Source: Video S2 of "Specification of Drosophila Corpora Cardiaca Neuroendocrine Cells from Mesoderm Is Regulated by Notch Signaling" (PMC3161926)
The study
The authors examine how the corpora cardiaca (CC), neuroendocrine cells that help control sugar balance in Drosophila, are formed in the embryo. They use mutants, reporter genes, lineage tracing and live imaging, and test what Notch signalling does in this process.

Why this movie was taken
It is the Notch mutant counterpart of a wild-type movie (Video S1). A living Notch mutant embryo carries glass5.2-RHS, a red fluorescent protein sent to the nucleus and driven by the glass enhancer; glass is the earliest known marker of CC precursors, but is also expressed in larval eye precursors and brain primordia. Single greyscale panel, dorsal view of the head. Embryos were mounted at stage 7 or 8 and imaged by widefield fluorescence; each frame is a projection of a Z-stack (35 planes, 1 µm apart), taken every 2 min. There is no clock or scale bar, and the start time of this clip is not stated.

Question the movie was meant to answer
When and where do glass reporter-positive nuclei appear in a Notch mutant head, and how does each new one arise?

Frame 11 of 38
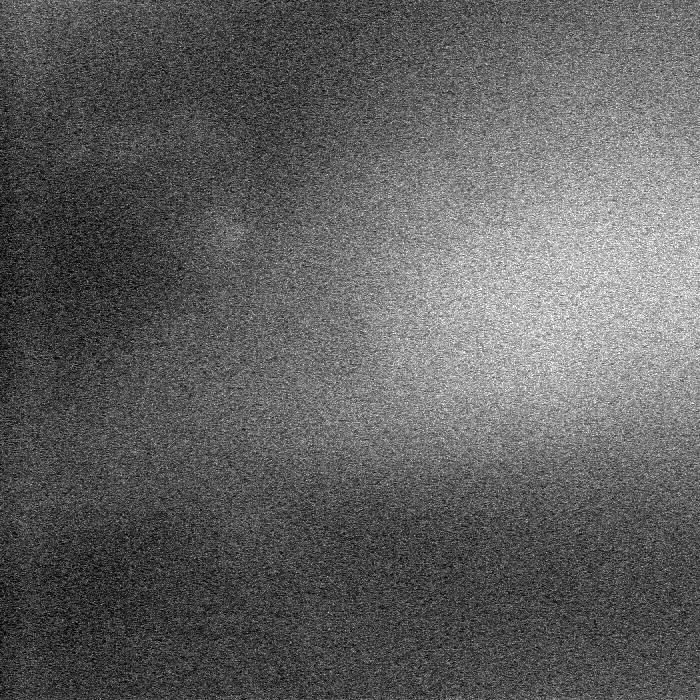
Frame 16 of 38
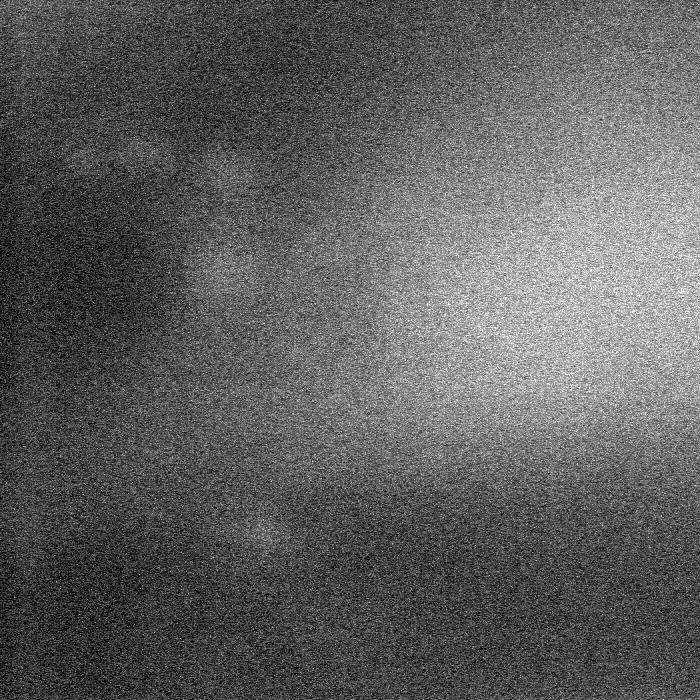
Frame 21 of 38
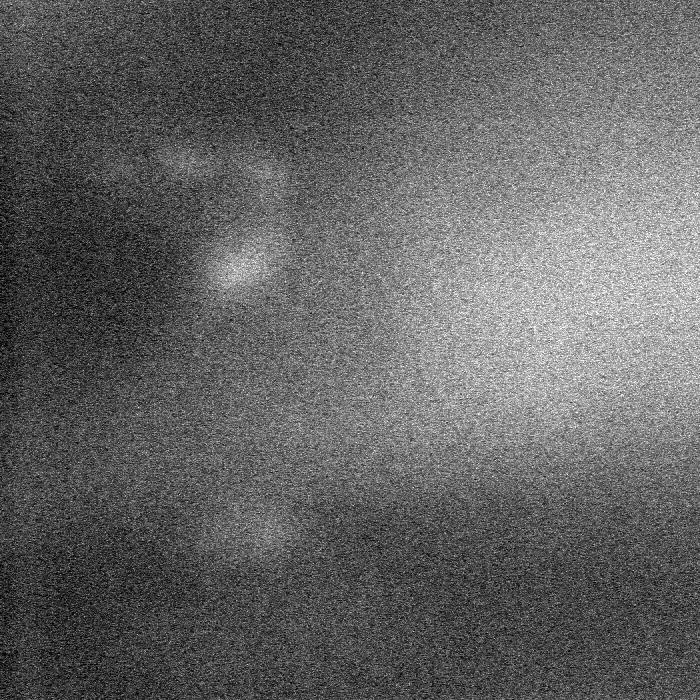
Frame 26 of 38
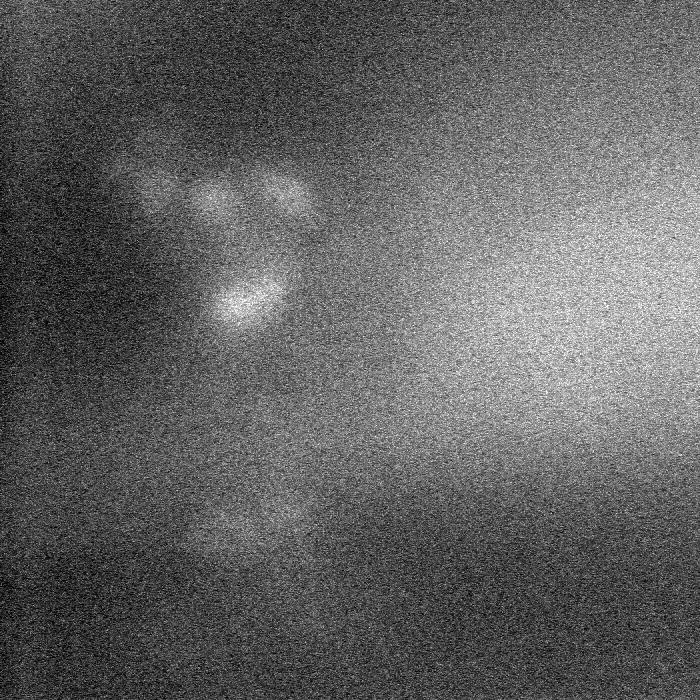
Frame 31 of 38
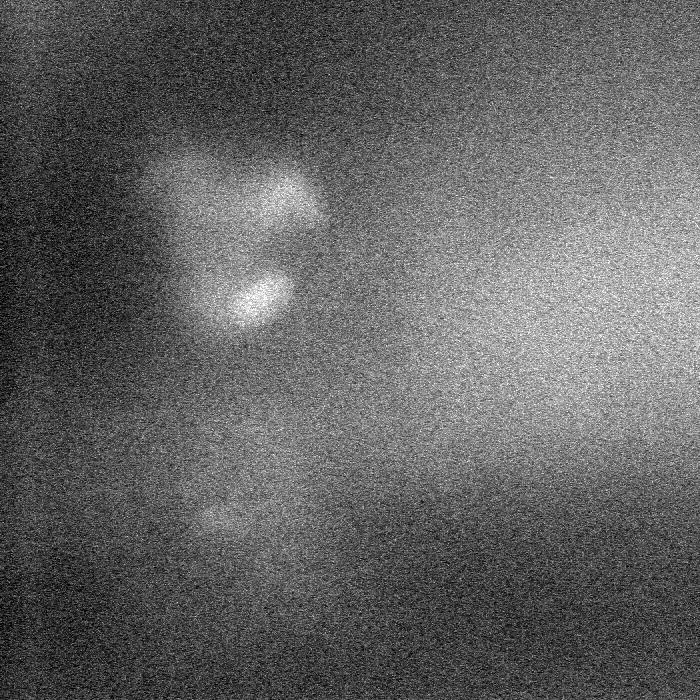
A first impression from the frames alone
The excess may build in two steps: several separate early expressing sites, then multiplication within each. Seen: the compact patch and about three row spots are already distinct by frames 11-13, and each row spot brightens in place with no visible splitting. Only after the haze phase does the group become a cluster of about five clear small nuclei plus fainter ones. Inference: loss of Notch first lets extra cells switch on glass (loss of lateral inhibition), and a later division or second recruitment step enlarges each site. Final cell number would then not measure how many founders were selected. Splits below detection before frame 11 cannot be excluded.

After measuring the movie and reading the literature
Extra gland precursors appear first, then probably divide
In one fly embryo lacking Notch, several separate cells switch on an early gland marker before the group breaks up into more and smaller nuclei, which is the two-step sequence the authors themselves describe.

In a normal fly embryo one cell on each side of the head turns on glass and founds the corpora cardiaca. The first reader proposed that without Notch the excess arises in two steps: several cells turn on glass separately, then each site multiplies. The first step is visible here; the second is likely but not followed cell by cell; and the paper already states both.

What limits the claim comes first. There is one mutant embryo. No mother was traced to daughters. The wild-type division shows no haze, so reading the mutant haze as mitosis lacks a direct control. After the first haze the count only returns to 5, and nearly all the increase comes in the last two frames, on both sides together.

What is seen. Three row spots and a compact patch stand clear of noise by frames 10-12. None of the three row spots clearly splits through frame 23; the right one then becomes an arc that may hold two nuclei. They brighten but also slide 65-75 pixels to the right, so 'in place' is not exact. Then the sites blur in turn: the left and middle row at frames 28-32, while the patch stays sharp, and the right spot and patch from frame 33. Signal is not lost. Resolvable nuclei on the brighter side go from 5 at frame 26 to 10-13 at frame 38, depending on spot size, and are smaller. A global focus change is unlikely because the blurring is staggered and the background texture is flat, but the smooth background is a weak gauge and local movement in depth stays open.

Wild type shows one site per side, and the brighter one visibly splits at frames 26-28. In these two embryos, then, late division is not peculiar to the mutant; the number of starting sites is.

The paper plots this embryo in Fig 3I: 2, 5, 7, more than 7, then more than 14 cells. It says the added cells appear without apparent division, that division starts at 60 minutes in both genotypes and that the count doubles. The general rule, that losing Notch turns more cells of a cluster into precursors, is known from fly bristles (PMC4287480).

One caveat is left. A row spot is present from the first frames beside a patch spot, and the row resolves from one blob to three over about 20 minutes. The paper treats all three row cells as later, yet its early arrowheads seem to mark one row blob and one patch blob. Early division in the row is then less firmly excluded than written. This is one noisy embryo, and the panel match is my inference.

Verdict: real, plausibly read, already in the source paper.

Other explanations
(a) Late recruitment of further cells. The paper itself adds two cells at 50 min; faint peaks appear by the left row spot at f25-26, (162,139) z 3.6 and (118,166) z 5.5. About 40% as a contributor, 15% as the main cause of the late rise.
(b) Movement in depth or a focus change, with f38 simply sharper. For: the rise comes in the last two frames on both sides together, and defocus also keeps summed signal. Against: background mid-scale texture is flat (1.76 at f26, 1.70 at f36, 1.77 and 1.76 at f37-38) and background shift at f36-38 is under 2 px, though this smooth background is a weak focus gauge; sites blur at different times; f38 must be blurred by sigma of about 12-15 px to fall to the 4-7 peaks of f34-36. About 15% as the whole explanation.
(c) One early founder divides to give the row. One blob becomes three spots in about 20 min (f1-11); the paper argues such fast divisions are implausible. About 10%.
(d) The row cells are other glass-positive cells (eye or brain). The paper counts them as corpora cardiaca precursors and shows eye precursors elsewhere (Fig 3). About 10%.

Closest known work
PMC3161926 (opened; source, nearest): same embryo, same two-step sequence, same conclusion. Left as new: only details it does not describe, namely the site-by-site haze, the sliding of the row and the early row spot.
PMC4287480 (opened, passages): in fly bristle clusters, loss of Notch pathway activity makes cluster cells adopt the precursor fate, added in sequence. Same principle; differs in tissue (wing disc), and the passages read do not address later division.
PMC4958321 (not opened; abstract): links Notch-mediated lateral inhibition to cell-cycle timing in the notum. Same theme, different tissue.
Searches 18, 19, 20, 22 and 24 returned no other report of corpora cardiaca precursor emergence in Notch mutants.

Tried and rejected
Spliced or repeated frames: none, frame difference steady at 28.8-31.7. Detection noise: signal-free area 0-1 peaks above z 3.5 per frame against 3-6 in the head region at f11-27. Whole-field focus loss as the cause of the first haze: rejected, the patch stays sharp at f28-32. Positive control for haze in wild-type division: came out against the mitosis reading; summed signal falls 283 to 175 and peak 67 to 47 over f26-28 as two spots separate, with no diffuse phase. The detector's wild-type counts flicker between 1 and 2 (brighter side 2 already at f22, 1 at f33-35), so it undercounts touching nuclei and the split time rests on viewing frames. A blur control shows the count is sensitive to strong blur only. A first version of that control failed on a software error and was rerun. Late mutant totals in a check are unreliable because signal enters the background margin; a check was used. Several Gaussian fits in a check merged neighbours and were not used.

